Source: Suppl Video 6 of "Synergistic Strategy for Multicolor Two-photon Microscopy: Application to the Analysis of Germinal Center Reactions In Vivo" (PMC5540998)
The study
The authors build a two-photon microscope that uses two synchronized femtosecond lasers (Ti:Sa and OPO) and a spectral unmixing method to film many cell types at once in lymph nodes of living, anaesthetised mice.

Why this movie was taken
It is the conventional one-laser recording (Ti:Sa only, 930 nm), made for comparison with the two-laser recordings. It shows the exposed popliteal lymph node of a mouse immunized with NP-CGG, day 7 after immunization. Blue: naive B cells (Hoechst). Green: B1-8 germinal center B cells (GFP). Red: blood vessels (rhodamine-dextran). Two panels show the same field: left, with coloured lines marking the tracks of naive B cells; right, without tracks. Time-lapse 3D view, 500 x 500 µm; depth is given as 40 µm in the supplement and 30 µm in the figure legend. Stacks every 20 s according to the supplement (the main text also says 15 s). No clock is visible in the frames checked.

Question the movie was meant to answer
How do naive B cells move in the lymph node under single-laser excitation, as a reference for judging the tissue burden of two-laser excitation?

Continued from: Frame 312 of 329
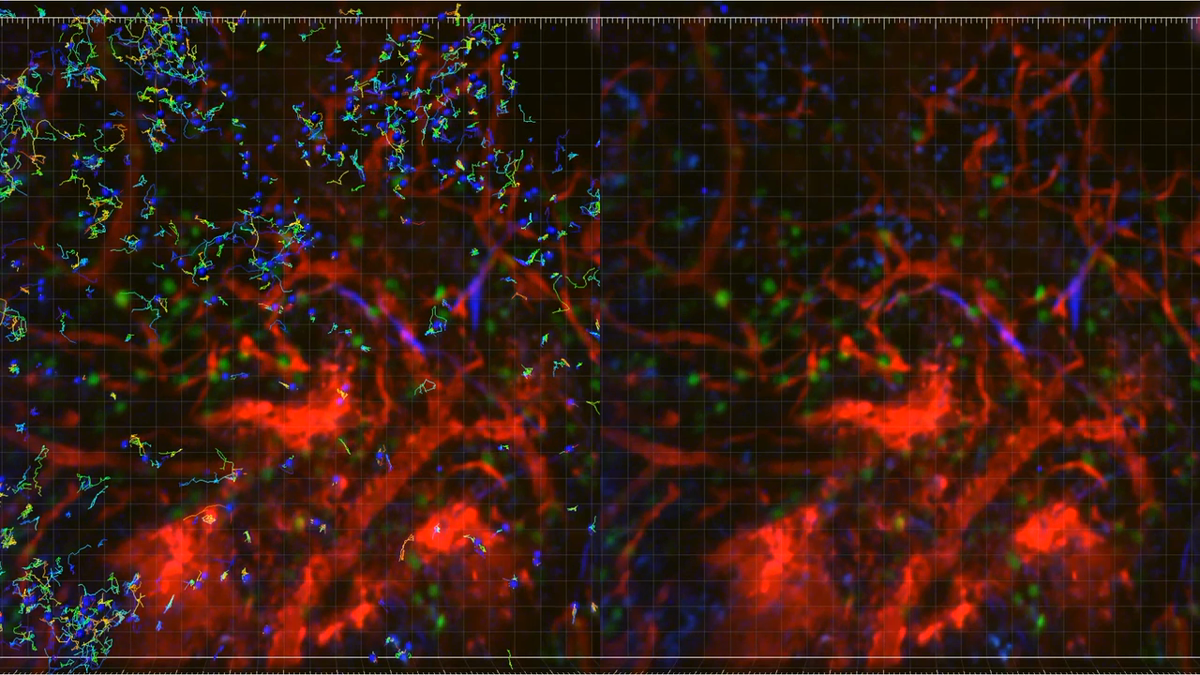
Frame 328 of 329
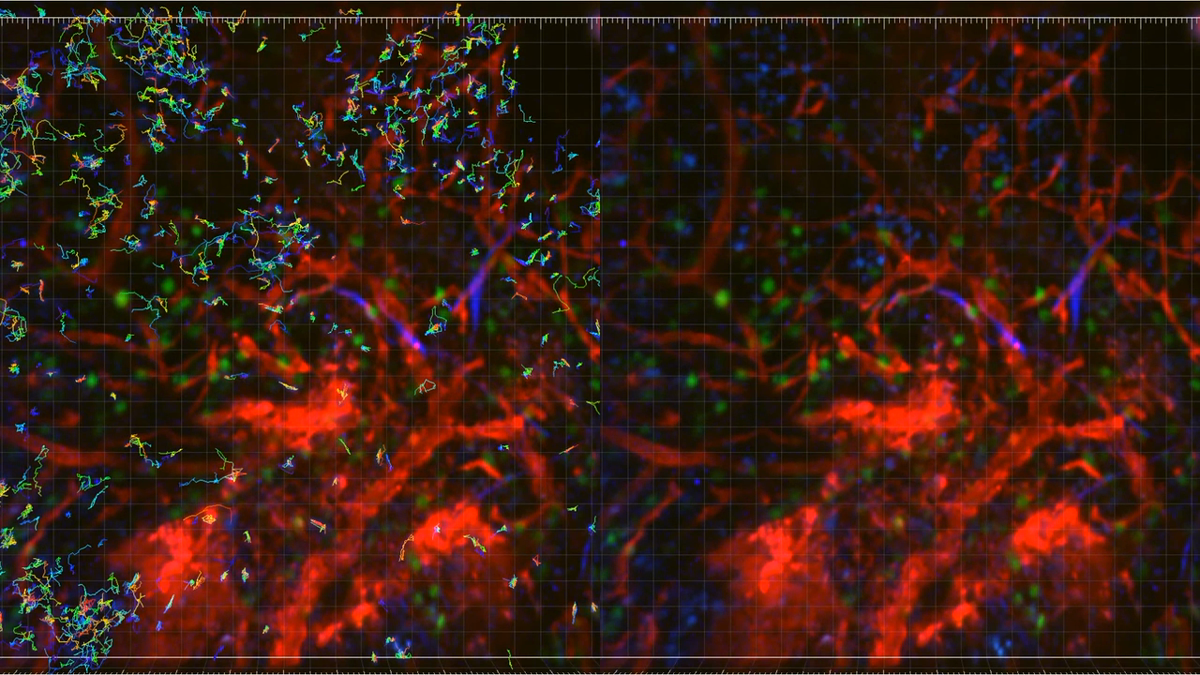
Naive B cells keep their territories to the end: Hoechst signal still fills the same patches among the capillaries, without visible dispersal, and the tracks remain mostly short and winding. The bright round objects in the tracked view vanish together at the last moment while the untracked Hoechst signal persists, so they are tracking markers and no cells were lost. Followed through the recording, these markers moved at about 3 µm/min in the image plane if stacks are 20 s apart, with no clear collapse by the end.

Several B1-8 cells, including the one near the collagen fibre, and the dextran-positive body beside it hold their positions. The thin winding vessel that had emerged now fades, while a small loop appears among naive cells and a faint fibre, probably collagen, emerges under the arch. Such scattered changes fit depth drift better than vascular remodelling. The large dextran regions hold their extent over these last stacks, but they remain far larger than at the start. Retention of naive cells has therefore not failed, whereas the vascular zone ends with dextran where there was little at first, so local leakage or sinus filling cannot be dismissed.

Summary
Naive B cells searched their follicle-like territories by short, winding crawls. From other work, CXCR5 and stromal CXCL13 guide naive B cells into follicles and support their movement there (PMC9627044). The film contains about 123 distinct stacks spread over 329 frames, so it lasts about 41 min at 20 s per stack, or about 31 min at 15 s. Hoechst-labelled cells rearranged among capillaries throughout, while their patches kept the same territories. B1-8 cells stayed scattered between patches and were nearly stationary: over 3 min (at 20 s) they shifted by about 1 µm, much of it perhaps drift, against about 2.3 µm for naive cells. Germinal center B cells are usually highly motile, so these may be plasmablasts.

The vascular zone changed most. The central dextran-positive region brightened by frame 66 (about 8 min). A patch beside the trunk then grew from about 125 µm² at frame 66 to 1,370 at frame 107 (13 min), 2,200 at frame 189 (23 min) and a peak near 3,100 at frame 253 (31 min). The central and lower regions rose again after frame 189, and all stayed high to the end. Dextran therefore probably accumulated locally outside vessels. Depth drift, seen in flickering capillaries and fibres, was added to this but does not explain one-way growth at several sites.

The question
The movie answers the question for displacement, less well for tissue health. Naive B cells moved by tortuous, confined paths without a common direction. The moving markers give a median in-plane speed of about 3 µm/min at 20 s per stack (about 4 at 15 s) and a straightness near 0.2. Speed was 3.1, 3.4 and 2.8 µm/min in successive thirds, with somewhat more slow cells at the end (28% below 2 µm/min, against 16-17%), so there was no collective arrest, though a mild late slowing is possible. Cells in the different territories ranged from about 2.5 to 5 µm/min.

This is slower than wild-type naive B cells in popliteal nodes elsewhere, 7.9 µm/min with a motility coefficient near 21 µm²/min (PMC9627044); here the coefficient is about 2. Motion in depth is missed, fast cells may be lost, and the preparation and immunization differ, so the gap does not prove damage. It does mean this movie should not be taken as undisturbed motility. The two-laser movie with tracked naive cells, 41 stacks long, shows no local signal gain comparable to the dextran patch seen here by stack 41, but it is a different field and its clock does not give real time. A reference for burden needs three-dimensional, drift-corrected speeds at several laser powers.

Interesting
Dextran gathers in several discrete regions of the vascular zone, with dark rounded gaps that may be unlabelled cells surrounded by it and small bright dots that may be phagocytes. I am confident of the increase and unsure of the cause: leakage, sinus filling or macrophage uptake. Test with a larger dextran, macrophage and sinus labels, drift-corrected volumes and reduced laser exposure; a rise that scales with exposure would point to photodamage.

Nearly all B1-8 cells that could be followed hold positions beside vessels or fibres. They could be plasmablasts settled outside follicles; confidence is high for persistence, low for identity. Stain the same region for CD138, Blimp-1 and GL7, with macrophage markers to exclude autofluorescence.

Isolated bright Hoechst-channel spots appear for single stacks all over the untracked view, including frame 189. They lie on dextran-bright tissue no more often than chance gives, which argues against cells carried in blood as the main source. Debris, dead cells, cells crossing the volume or detection artefacts remain; confidence is low. Test with faster imaging and a viability dye.

